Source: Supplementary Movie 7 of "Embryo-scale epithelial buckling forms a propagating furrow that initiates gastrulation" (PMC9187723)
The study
The authors combine a 3D computer model of the embryo surface, whole-embryo light-sheet imaging and infrared femtosecond laser manipulation to ask which forces fold the ventral tissue (prospective mesoderm) at the start of gastrulation.

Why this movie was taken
Before filming, a laser was used to cauterise two places on the ventral side, at asymmetric positions along the anterior-posterior axis, to act as artificial fixed points. The living embryo was mounted in soft gel and imaged by multi-view light-sheet microscopy. The movie is a single greyscale panel, a digital section that appears to be the mid-sagittal one, with the outer tissue surface facing down. The signal is probably the membrane marker Gap43::mCherry; the genotype is not stated for this movie. The bright spots near the left and right edges are probably the cauterised sites; they are not labelled. Scale bar 100 µm (top left). No clock is printed and the frame interval is not stated.

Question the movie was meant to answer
With two fixed points imposed, what happens over time to the shape of the ventral tissue between them?

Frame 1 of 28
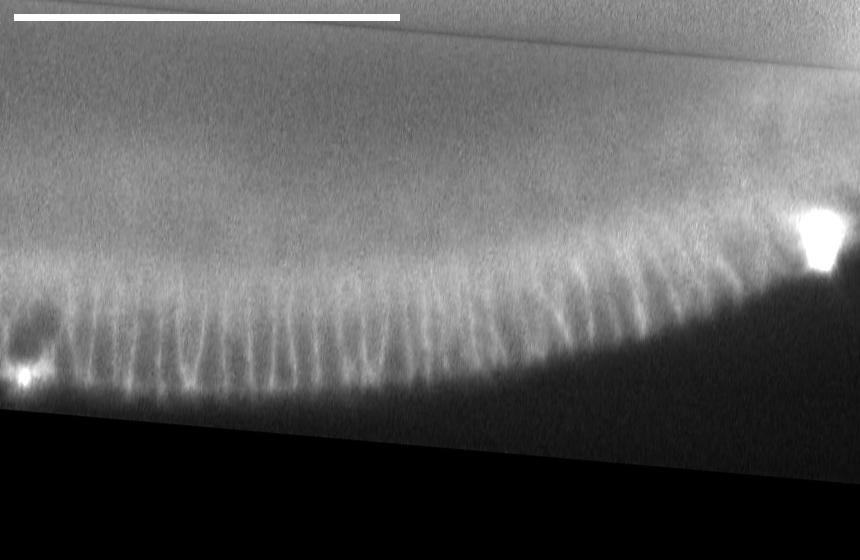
The prospective mesoderm is still an unfolded epithelium, one cell thick, wrapped around the yolk. Lateral membranes, probably marked by Gap43::mCherry, outline tall columnar cells with apical ends facing outward and basal ends fading into the yolky interior. Scattering there hides whether the basal membranes have fully closed.

From other work, Twist and Snail specify these cells, and Fog and Rho signalling then activate apical myosin II. Adherens junctions link the contractile networks into a tissue-wide sheet that shortens mainly across the embryo's width, while tension stays high along its length. Apical constriction, with yolk and cytoplasm resisting compression, helps drive the furrow inward.

The cauterised sites, probably the two bright spots about 200 µm apart, should anchor the tissue, most likely to the vitelline membrane. The experiment asks how contractile tissue on a convex surface behaves when its ends cannot move: tension along the curve should have an inward component, as in a bowed string pulled taut.

For now the apical surface between the sites is smoothly convex, with no indentation. A few neighbouring membranes converge apically, which may be early constriction or just an oblique section. The dark cavity inside the left-hand spot is probably laser damage.

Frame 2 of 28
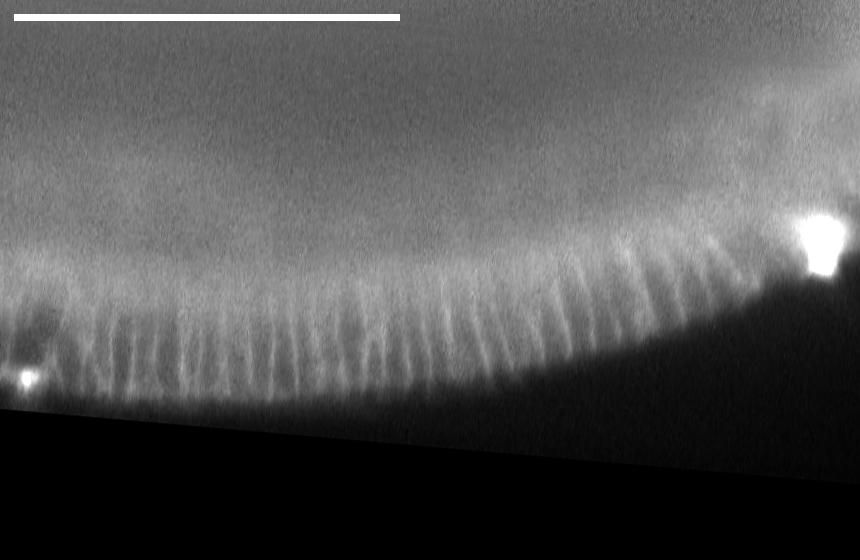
The prospective mesoderm has not begun to fold: its apical surface still bulges smoothly outward between the two probable cautery sites, and the cells remain tall and columnar. Any apical myosin tension is either still low or still balanced by the yolk and cytoplasm, which resist inward displacement.

The membrane pairs that converged apically in the first frame, most clearly a few cells from the left-hand site, now look nearly parallel. Sustained constriction would have kept or deepened those wedges. The sectioned pattern of membranes has changed a good deal in this one step, so the first wedges were more likely an oblique cut than the start of folding, and a brief apical pulse cannot be judged. In other work, ventral cells show pulsed contractions before a ratchet stabilises their reduced apical area, but a single section cannot show that here.

Both sites and much of the apical surface sit about 1 to 2 µm farther outward. Because anchors and tissue shift together, this is a moved embryo or section rather than a deformation of the sheet.

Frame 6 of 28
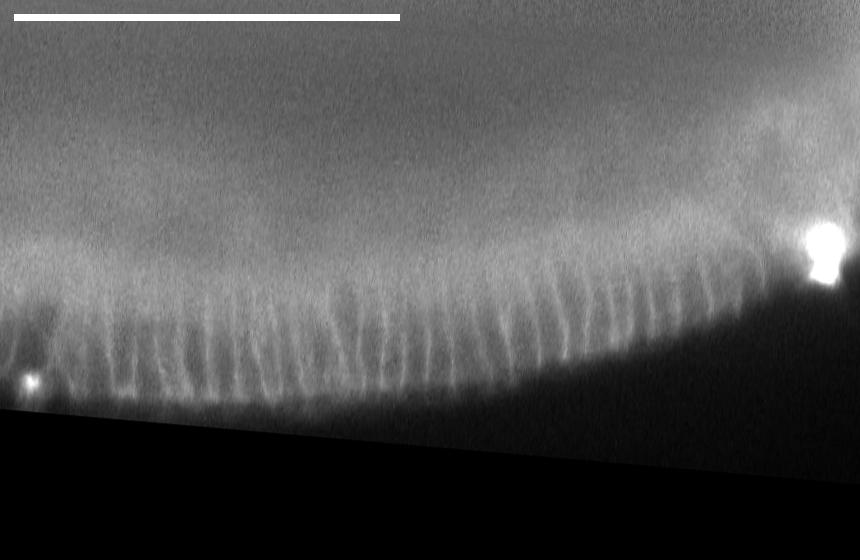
The prospective mesoderm is starting to reorganise without folding. Next to the right-hand site, lateral membranes that ran almost perpendicular to the surface, basal ends slanting away from the site, now stand steeper over several successive frames. Their apical ends move by no more than about a micron, so the visible change is mostly basal, toward the anchor. This could be cytoplasm and yolk shifting beneath an apically held sheet, as in other work where the cell interior flows with apical contraction. A section drifting into neighbouring cells would look similar, although several membranes here can be followed.

Toward the left, several membranes now lean with their apical ends toward the middle of the span, and some left-half cells have slid up to 2 µm that way along the embryo while mid-span cells stay put. Short apical stretches also look brighter. That fits early, uneven tension along the sheet, but myosin is not labelled and no row of cells is clearly wedge-shaped.

The left-hand site moves about 1 µm outward and the right-hand one about 2 µm, and the apical surface between them keeps its convex outline, about 11 µm outside the line joining the sites. Any tension has therefore not yet overcome the resistance of the interior.

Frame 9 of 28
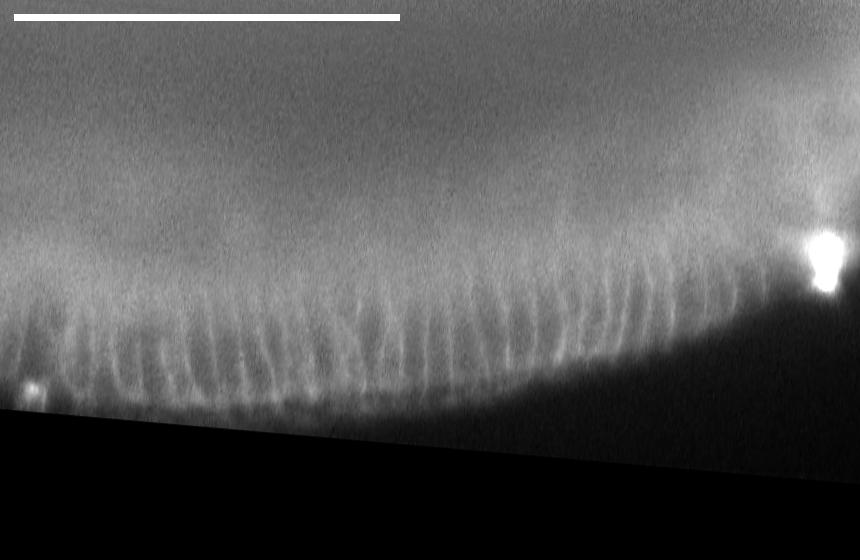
The prospective mesoderm is probably just beginning to be drawn inward between the anchors. Both cautery sites have shifted outward together by about 2 µm, mostly in one step, as a drifting embryo or section would do, yet the apical ends of the mid-span cells have hardly moved. These cells now end at a faint line, with a dimmer band outside it that has spread toward the right-hand site over successive frames. The band is probably flanking tissue blurred into the section, still bulging outward beside a slightly recessed midline, though haze or a shifted section could look similar.

The sheet is also contracting lengthwise. Left-half cells slide roughly 1 to 2 µm toward mid-span, and apical ends of several right-half cells move about as far toward it from the other side, while mid-span membranes stay in place. The right-half apical ends now lead their basal ends, so these cells curve and lean toward the middle of the span. Cells simply perpendicular to a convex surface would splay apically, so the apical side is probably being pulled. There is still no clear row of wedge-shaped cells and no concave furrow; the outer contour remains convex.

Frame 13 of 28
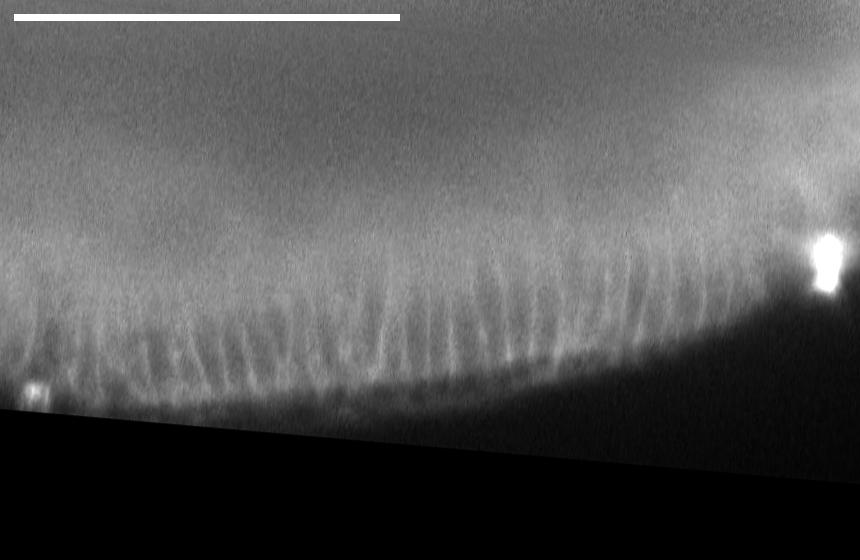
The prospective mesoderm is now clearly being drawn inward between the two anchors. The apical ends of mid-span cells retreat about 3 µm over these frames, while both cautery sites move less than a micron, so drift of the whole embryo cannot explain it. Their apical line has flattened: its bulge outside the line joining the sites falls from about 10 to about 7.5 µm. This fits tension along a curved sheet with fixed ends, although apical constriction across the embryo's width would also sink the midline.

Lengthwise contraction continues. Left-half cells slide about 2 µm more toward mid-span and right-half cells roughly 1 µm, while mid-span membranes keep their positions. Beside the left-hand anchor the deep part of a cell from beyond the spot also shifts toward mid-span, narrowing the dark cavity, so this anchor may hold the apical side better than the tissue beneath.

The dim band stays where it was as the apical line withdraws from it, and the gap reaches farther toward the right-hand site. This strengthens the reading that the band is flanking tissue left outside a shallow furrow, and makes simple haze less likely. Cell tilts remain uneven, without a regular row of wedges.

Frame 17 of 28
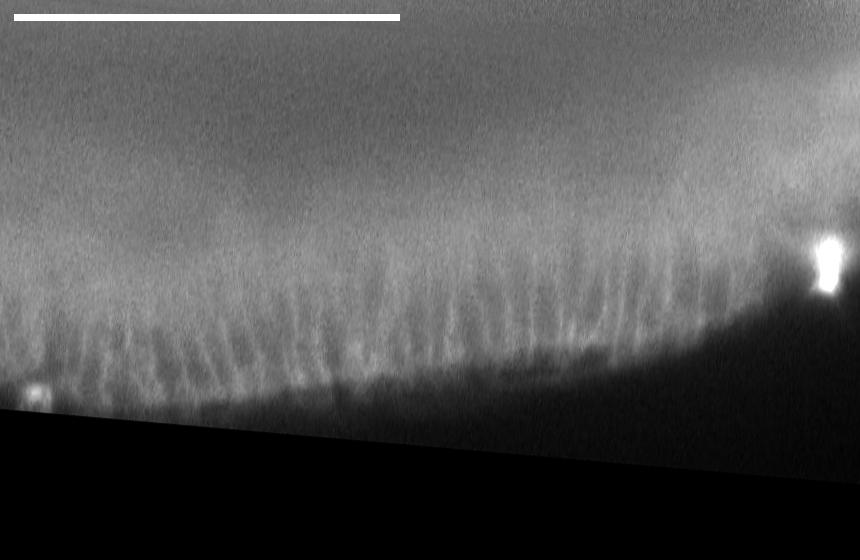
The prospective mesoderm keeps sinking between the anchors. Mid-span apical ends move inward by roughly another 2 µm in small steps, and less toward the left, while both cautery sites stay put. The dark gap outside them deepens toward the right-hand site, and the band beyond it dims, perhaps as flanking tissue is drawn in or leaves the section.

Mid-span membranes sink with almost no lengthwise displacement, but cells on either side converge on them: those in the left half slide about 2 µm more toward mid-span, those in the right half about 1 µm. The stretch between the left quarter and mid-span is therefore shortening along the embryo. In other work these cells constrict mostly across the width and much less along the length (PMC7717907), so lengthwise tension here appears strong enough to produce some shortening too. The tissue beside the left-hand anchor must stretch or be fed from beyond it, because the cells there move away while the spot does not. That tension could help pull the curved sheet inward, although it is not measured here.

The mid-span line is now nearly straight, about 5 µm outside a line joining the sites, and bends more sharply toward the right-hand one. A bright apical patch on the right-hand side of mid-span may reflect membrane crowding.

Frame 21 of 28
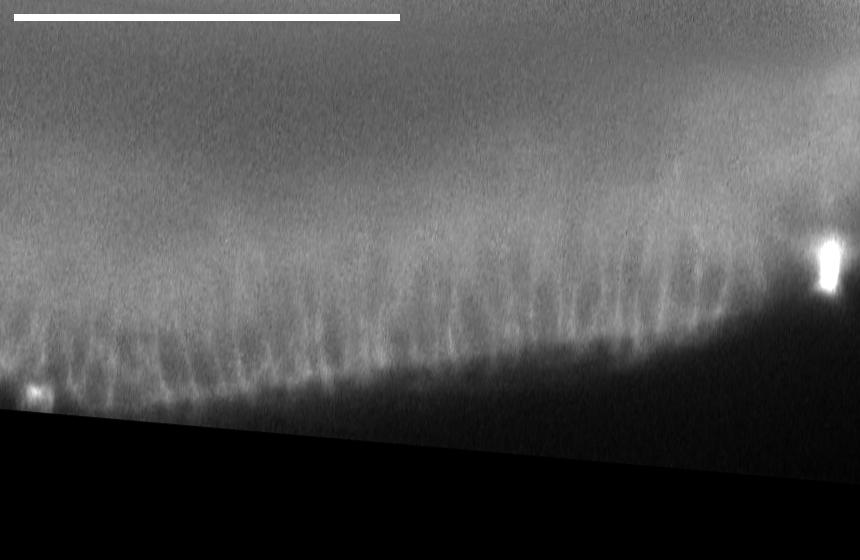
The prospective mesoderm keeps sinking between the anchors, slightly more slowly. Apical ends near mid-span move inward by just under 2 µm, and those closer to the right-hand site by about a micron or less. Neither cautery site shifts.

A gradual slowing fits a taut sheet with fixed ends: tension pushes inward only where the sheet is curved, so straightening weakens its own driving force. Mid-span is now nearly straight, with the remaining bend concentrated near the right-hand site. Rising resistance from the yolk, or weaker apical contraction, could also explain it; force is not measured here.

Lengthwise convergence continues beneath this change: left-half cells slide another 1 to 2 µm toward mid-span and some right-half cells about 1 µm, while a mid-span membrane stays within about a micron of its position as its apical end sinks. The band outside the apical line has faded further and its gap is less distinct, probably as flanking tissue is drawn in, though a shifting section could do the same.

The bright apical patch toward the right is weaker and more broken, while apical signal has risen closer to the right-hand anchor. The signal has therefore spread along the bend rather than simply disappeared.

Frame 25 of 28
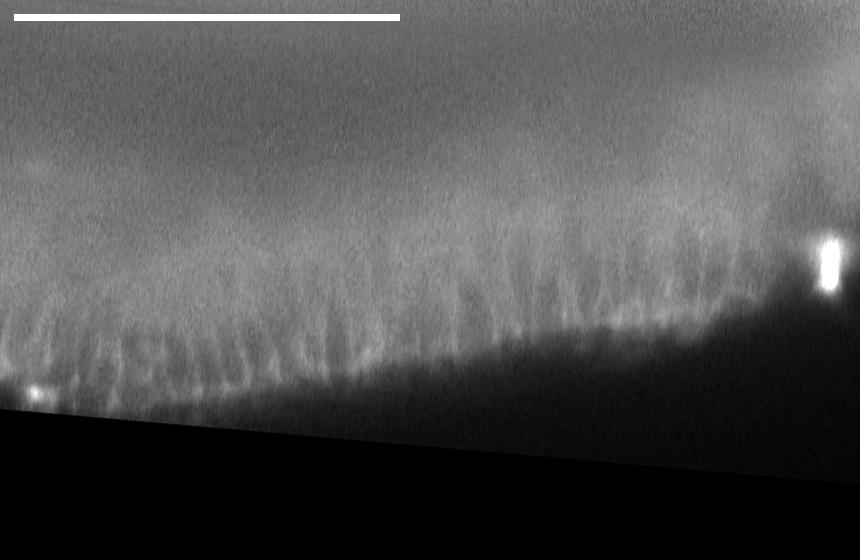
The prospective mesoderm is still being drawn inward, and the deformation has spread toward the right-hand anchor. Apical ends at mid-span sink about 1 to 2 µm more, and those partway to that site, where sinking had lagged, sink 2 to 3 µm. Cells beside either anchor hardly move. The right-hand bend is therefore squeezed into a short, steep step with a small notch next to the fixed site, as expected where mobile tissue meets a clamp.

The apical line between mid-span and that step now looks slightly concave, although its ends are blurred by remaining outside haze. Lengthwise tension alone should straighten a curve, not hollow it, so constriction across the width probably contributes. The advance near the right-hand anchor also shows that straightening at mid-span has not exhausted the drive.

Apical signal there has strengthened into a broader band along the hollow, continuing its spread toward the anchor. It could reflect crowded or tilted membranes, but does not report myosin. Left-half cells still creep about a micron toward mid-span, less than before, while the mid-span membranes keep their lengthwise positions.

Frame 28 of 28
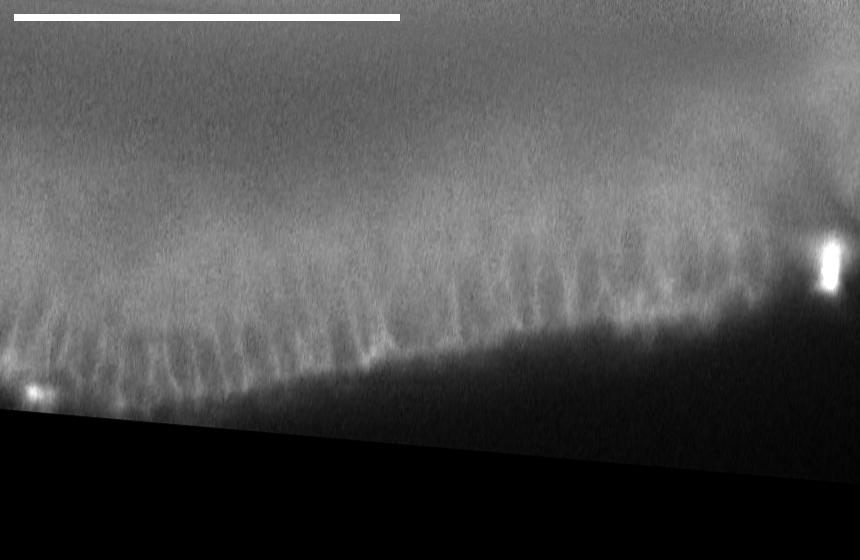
The prospective mesoderm is still being pulled inward, but only slightly and unevenly. Apical ends at mid-span sink roughly another micron, the shoulder of the step beside the right-hand anchor draws in by a similar, blurrier amount, and cells nearer the left-hand anchor barely move. Both cautery sites hold. Lengthwise sliding of the left-half cells toward mid-span has slowed to a micron or less, so convergence and sinking are fading together.

The outside haze has almost gone left of mid-span, leaving a sharp, nearly straight apical edge; flanking tissue has probably been drawn in or left the section. The slight hollow toward the right persists, so constriction across the width still looks like a contributor.

Overall, the span between the anchors has gone from an outward bow toward a taut chord: it reaches the line joining the outer faces of the sites just right of mid-span, but stays 3 to 5 µm outside it toward the left. Cells also converged lengthwise from both sides, most strongly from the left, which directly shows shortening along the embryo. This is the outcome expected if lengthwise tension helps internalise curved tissue, but one section cannot separate that from sideways constriction, and the movie ends without a visibly closed furrow.

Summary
The prospective mesoderm is an epithelium wrapped around the yolk. In other work, Twist and Snail, through Fog and Rho, activate apical myosin, which constricts mainly across the embryo's width while tension stays high along its length. Here two cauterised sites, about 200 µm apart, probably held the sheet's ends; such burns can fuse tissue to the vitelline membrane (PMC4846315). No clock is shown, so times are frame numbers. In frames 1–6 the apical surface stayed convex while cells toward the right-hand anchor changed tilt. The whole scene, anchors included, drifted outward by 4–5 µm until about frame 8. Inward movement was tentative at frame 9 and clear by 13, with the anchors still. Mid-span apical ends then sank at a gradually falling rate to frame 28, roughly 8–11 µm in all. Mid-span membranes kept their lengthwise positions, but cells on both sides converged on them, by about 7–12 µm from the left and 3–5 µm from the right. Inward movement reached the region near the right-hand anchor by frame 25, leaving a short, steep step. No closed furrow was visible.

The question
The ventral tissue between the fixed points changes from an outward bow to a nearly straight line approaching the chord between them. Frames 1 and 6 show the bow, about 11 µm high, 13 the withdrawal from the outer band, and 21 and 28 the straightening. The line ends on the chord just right of mid-span and 3–5 µm outside it toward the left, slightly hollow toward the right, with a steep step at that anchor. The movie answers the question about shape clearly, except where haze blurs the apical edge. It answers the cause only partly: the shape and the lengthwise convergence fit tension pulling a curved sheet inward, but constriction across the width would also sink this midline, and there is no force measurement. In the same study's untreated embryo, ventral cells also converge lengthwise toward mid-embryo and the ventral outline flattens, so neither feature by itself requires the anchors.

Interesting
The sheet shortens along the embryo although its ends are held. A stretch from the left quarter to three-quarters of the span shrinks by about 11%, far more than the bow-to-chord change in contour needs (about 1%), and tissue beside the anchors must stretch or be replenished. At the left-hand site the deep part of a cell from beyond the anchor moves past it, so that anchor may be leaky. Confidence in convergence is high, in leakage moderate. Tracking cells in 3D across the anchors would test it.

Cells toward the right-hand anchor change their tilt between frames 1 and 13, starting before clear sinking: first the basal ends shift toward the anchor, then the apical ends move toward mid-span. Interior flow beneath a held surface, followed by apical pulling, could explain it. Confidence is moderate, because the section drifted. Tracking yolk particles would help.

The two ends behave differently: cells near the left-hand anchor slide lengthwise but barely sink, whereas tissue near the right-hand one ends in a steep step. Local curvature, anchor strength or uneven contractility could explain this. The difference is clear, its cause uncertain. Repeating with shifted anchors, and cutting tissue beside each to measure recoil, would separate these.

